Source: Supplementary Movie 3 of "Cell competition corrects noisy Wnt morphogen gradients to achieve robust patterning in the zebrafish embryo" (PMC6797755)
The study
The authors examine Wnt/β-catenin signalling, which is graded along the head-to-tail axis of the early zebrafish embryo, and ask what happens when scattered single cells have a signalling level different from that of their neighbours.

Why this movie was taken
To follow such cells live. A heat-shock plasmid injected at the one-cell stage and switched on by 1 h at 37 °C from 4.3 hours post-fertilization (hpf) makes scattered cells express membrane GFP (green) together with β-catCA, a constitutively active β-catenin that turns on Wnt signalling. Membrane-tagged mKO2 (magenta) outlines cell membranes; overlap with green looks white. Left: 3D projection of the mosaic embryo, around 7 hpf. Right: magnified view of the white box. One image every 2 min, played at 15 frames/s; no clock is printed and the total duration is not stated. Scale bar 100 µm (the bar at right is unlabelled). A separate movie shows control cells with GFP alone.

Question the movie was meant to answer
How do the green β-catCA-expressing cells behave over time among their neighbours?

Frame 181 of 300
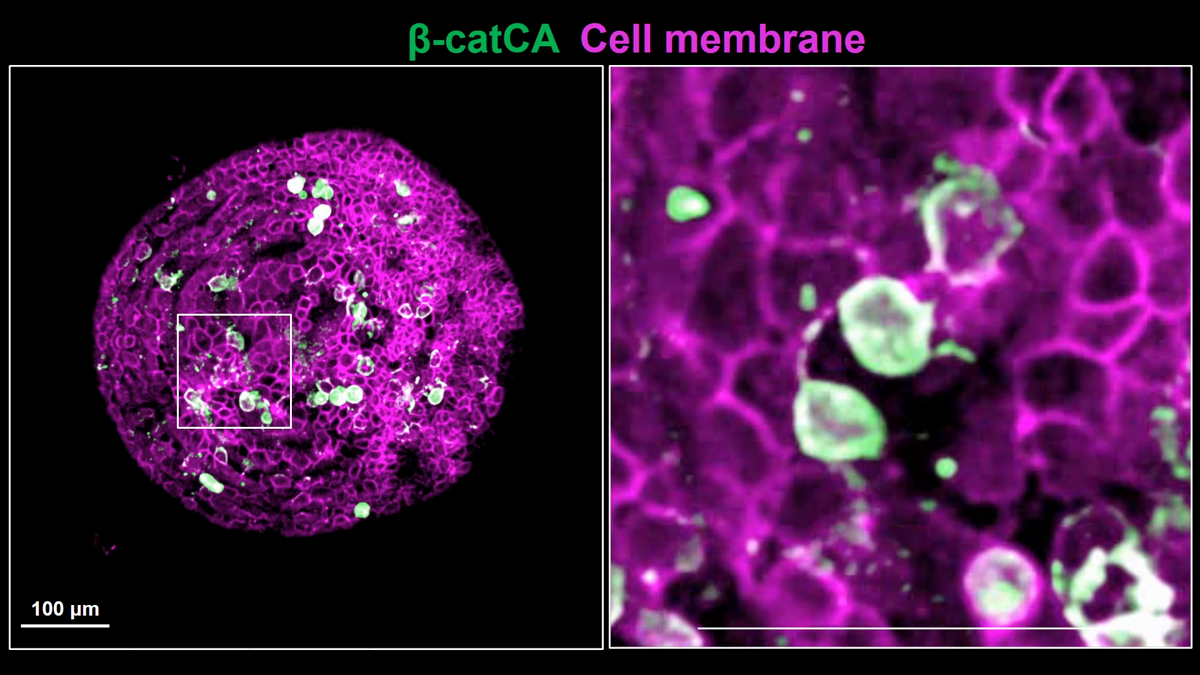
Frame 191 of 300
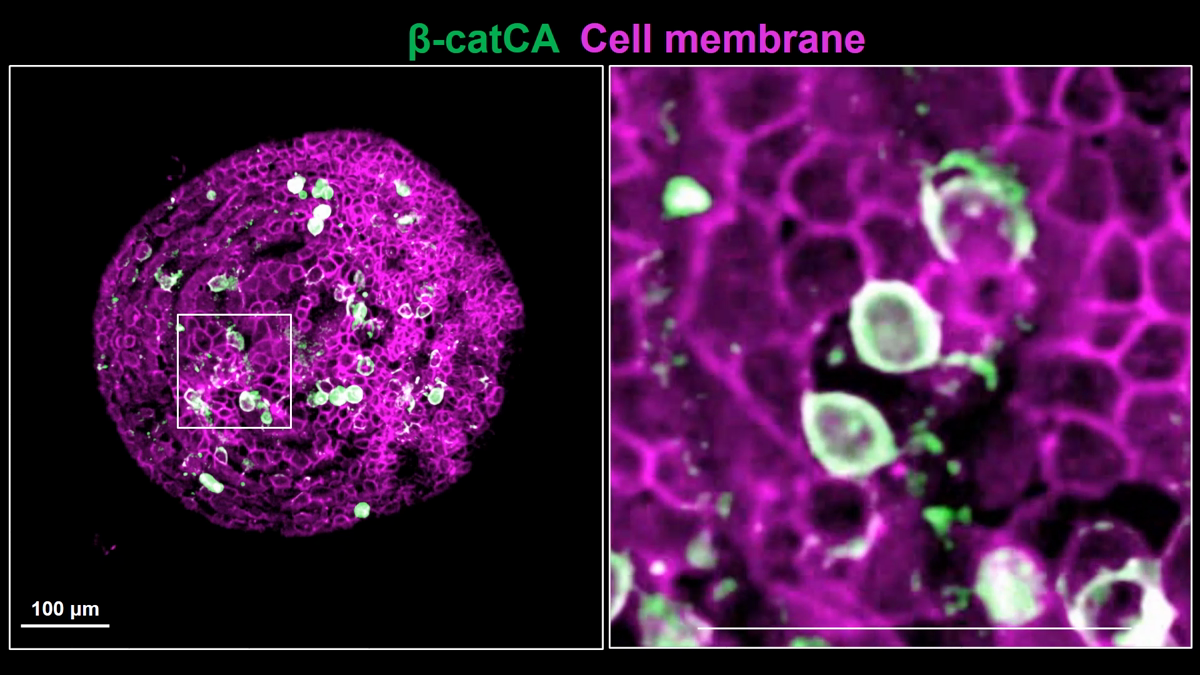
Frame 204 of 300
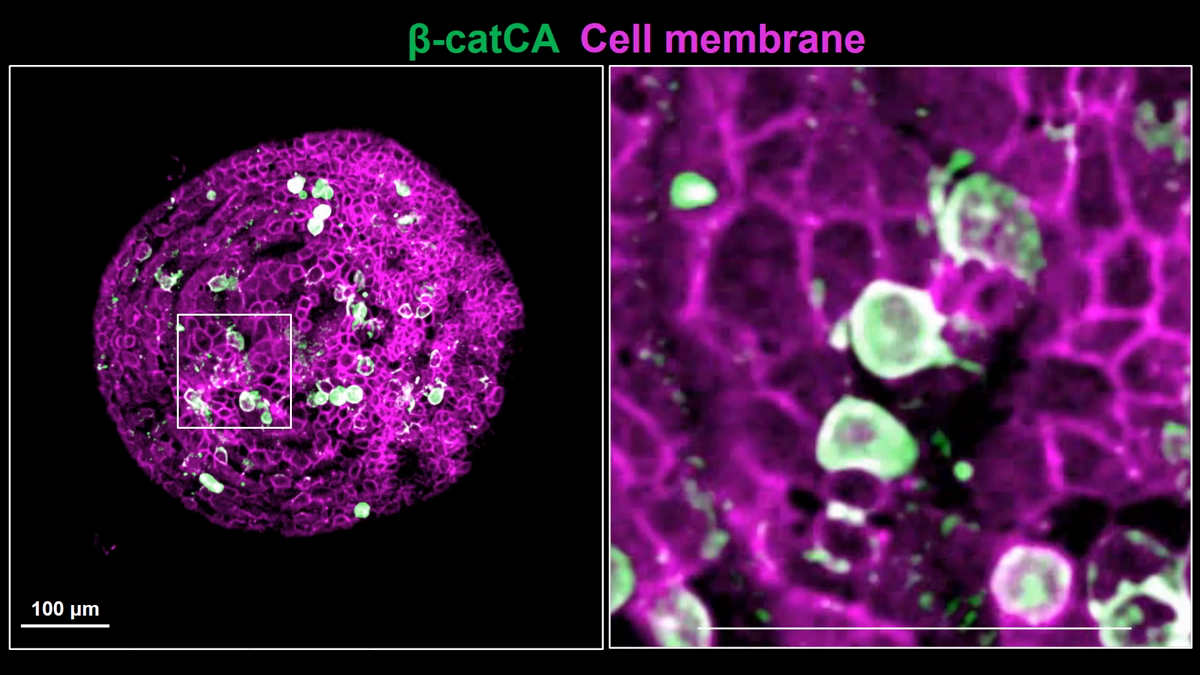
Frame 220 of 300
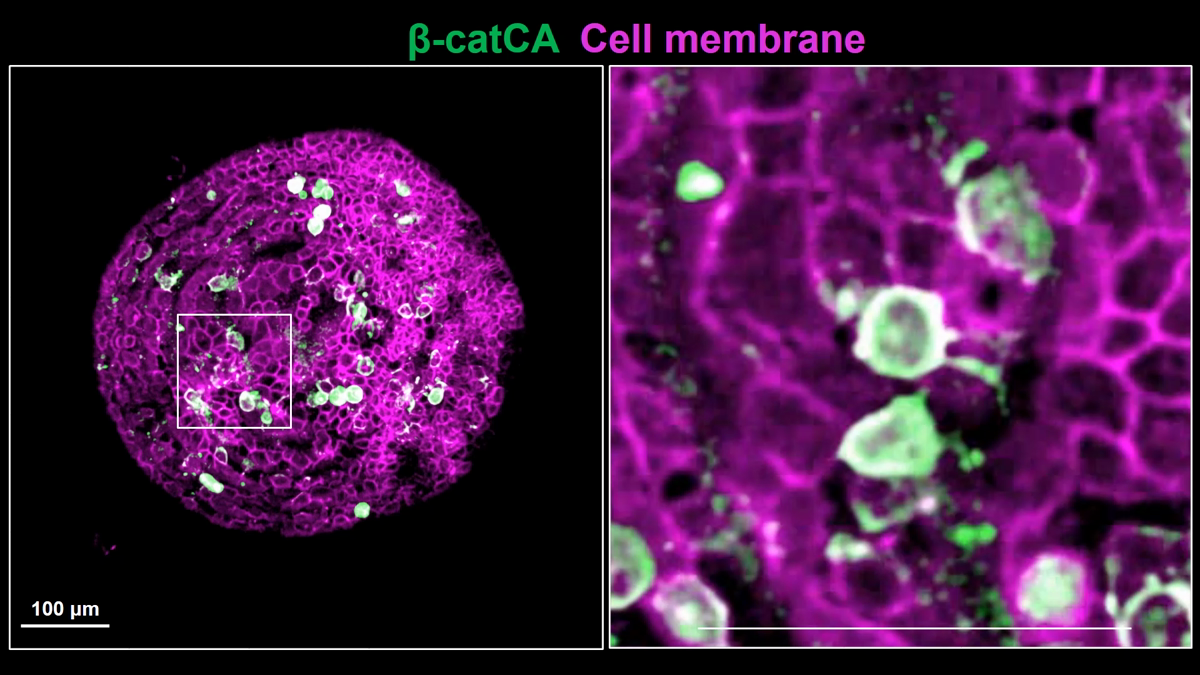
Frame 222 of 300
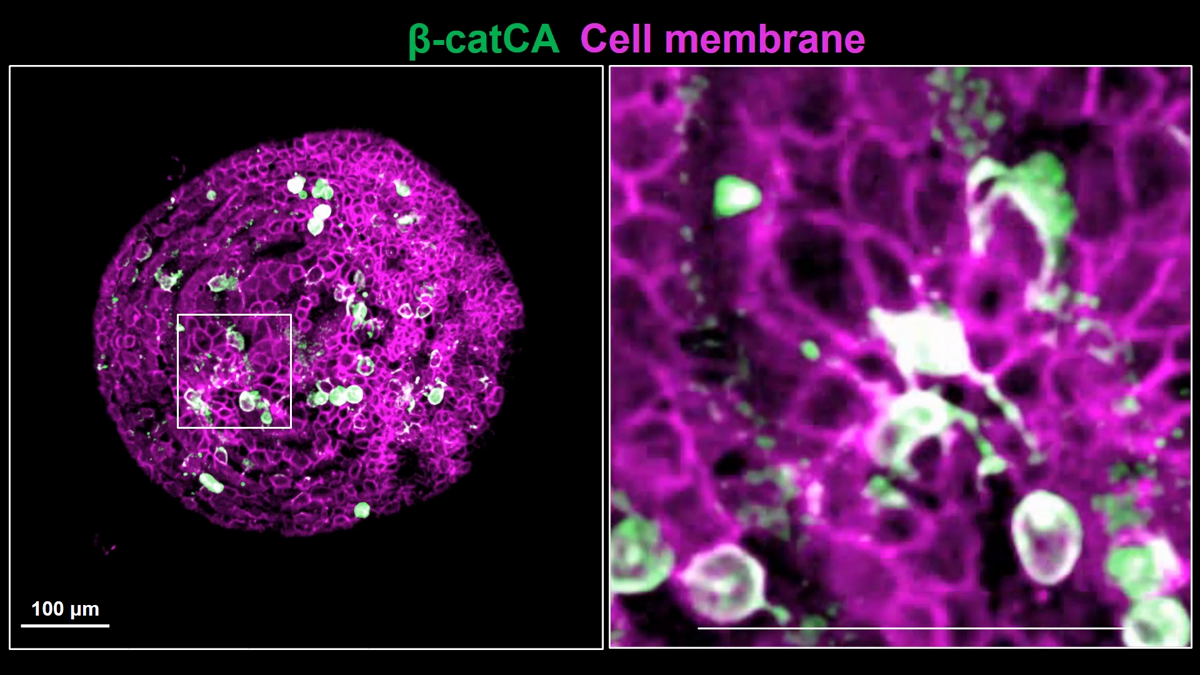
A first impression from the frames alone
Contraction works like a ratchet: a tracer body steps toward the focus and only partly returns. Seen (approximate positions from the contact sheets): the body stays almost fixed from 143 to 220, jumps several µm toward the rosette at 222, drifts back partly by 247, jumps again over 249-251, then drifts back partly by 294. Its net displacement is roughly 10-15 µm. Inference: each pulse leaves permanent deformation, as when cells are lost, junctions remodel or a gap is sealed. A purely elastic twitch would return fully. The step looks larger than the 3-5 µm in my notes for distant tissue, so this body may lie nearer the focus or in a more mobile layer.

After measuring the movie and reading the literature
Sudden inward jump of tissue; ratchet unproven
In one zebrafish embryo carrying Wnt-overactive cells, the tissue around a bright cluster was pulled inward by up to about 10 micrometres within two minutes, but how much of that shift remained 20 minutes later depends on how background drift is subtracted, so a ratchet is not shown.

What could not be shown comes first. A ratchet needs displacement that survives drift correction, lasts after the contraction ends, and adds up over pulses. Neither of the 2 pulses passes all of these. After pulse 1, unlabelled tissue appears to have returned by 28% (raw), 23% (relative to distant tissue) or 90% (drift extrapolated from frames 76-86) of its inward step after 22 min (72 patches). An earlier drift window gave 32% (95 patches). Sham pulses in three quiet intervals gave apparent net shifts up to 2 um. After pulse 2, patch matching near the body failed, and only 18 min remain before the movie freezes.

What is seen is the jump. The small green body moved 9.3 um in one 2-min interval at frame 222 and 13.8 um over 247-251, with a net 14.9 um by 269. It was not stationary beforehand; it had drifted about 9 um upward. Its return is not a simple recoil: x comes back by 45%, while y overshoots with the tissue flow. Along the step axis it recovers about half to 85%, depending on the reference. It also slips relative to its neighbours, so it is an imperfect tracer.

The jump is shared by tissue. Of 15 nearby unlabelled patches, 11 moved the same way; 3 moved oppositely and 1 hardly in x. Across the embryo, inward motion falls from 10.3 um at 75-100 um to 0.2 um beyond 230 um, which excludes a splice or global drift. The GFP-only control showed no such event in 50 intervals (at most 1.6% of patches, against 27% here). That is one embryo against one embryo. Movie 2 is ambiguous and shows fan-like membranes without beta-catCA, so a Wnt link is not shown.

The bright core fades from 398 to 91 um2 by 245 while magenta stays condensed. I judge incomplete recovery at 22 min more likely than not (60%) and a true ratchet unlikely (15%). Cell loss, junction remodelling and extrusion as causes are untested.

The source paper uses the movie only to show elimination of beta-catCA cells. All seven main figures, Supplementary Fig. 3, the searched supplement and the reviewer file say nothing of tissue displacement. The nearest paper opened, PMC5665469, shows neighbours contracting around a killed cell within about 2 min in this epithelium. What is left as new is one example of a longer reach, not a ratchet.

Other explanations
1. Slow elastic or viscoelastic recovery, or contraction still partly held (about 50%): magenta still condensed at 245, second pulse at 247. Cannot be separated from permanent change here.
2. Ordinary gastrulation flow and changing drift create the residual (about 35%): the fraction returned swings from 0.23 to 0.90 with the reference, and shams show up to 2 um apparent net shift; far tissue moved about 4.3 um up during recovery. Does not explain the jump itself.
3. True plastic ratchet (about 15%): net tracer shift 14.9 um and little x return of 11 neighbours, but no second clean pulse or long follow-up.
Also: the tracer slips about 4-5 um relative to its neighbours after the step and may lie in another layer; a time splice is very unlikely; phototoxicity or injection stress as trigger is not excluded.

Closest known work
Nearest opened: PMC5665469 (keyword passages): zebrafish mid-gastrula epithelium, laser-killed cell extruded by an actomyosin ring formed in neighbours about 120 s after killing. Same tissue, stage and minutes time scale; it measures the ring, and the passages read do not report displacement of distant tissue or its return. Left as new: one instance of a jump measurable to about 130-170 um, in a mosaic Wnt embryo; the retained part is not established.
PMC8789724 (opened, a check, keyword passages): review; apoptotic cells pull on neighbours, whose orthogonal junctions elongate and relax. Same kind of mechanism, smaller scale.
Abstracts only: PMC10171865, PMC7403717, PMC4445457 (ratcheted apical constriction in mouse or fly gastrulation); PMC13741241 (model, mechanical memory of repeated pulses); PMC6224566 (vSrc cell extrusion in early zebrafish epithelium).

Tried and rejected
My first version said incomplete recovery was supported at 75%; the rerun with shams and three drift references does not sustain that, so it is lowered to 60% and the interpretation to 'cannot tell'. Optical flow and a larger version of the rerun gave no output. Automatic focus finding was unstable; their radial fits are discarded and pulse 1 was rerun with the visible focus. White-box lines were in-painted. Jump scan: Movie 3 peaks at left frames 88, 114, 116 (27%, 18%, 16% of patches >3.5 um; median 0); Movie 4 maximum 1.6% of patches in 50 intervals. Movie 2 scored as high as 36%, but with a median of 14% per (double) interval, sparse yolk-side membranes and structures coming in and out of view; not counted as a repeat, nor as a clean negative. Fan-like membranes around bright foci in Movie 2 are a lead that such rosettes can occur without beta-catCA, which would weaken any link to Wnt. Tests that could not be run: isolated pulse with long follow-up, second pulse near the tracer, raw z-stacks, myosin or death marker, more embryos.

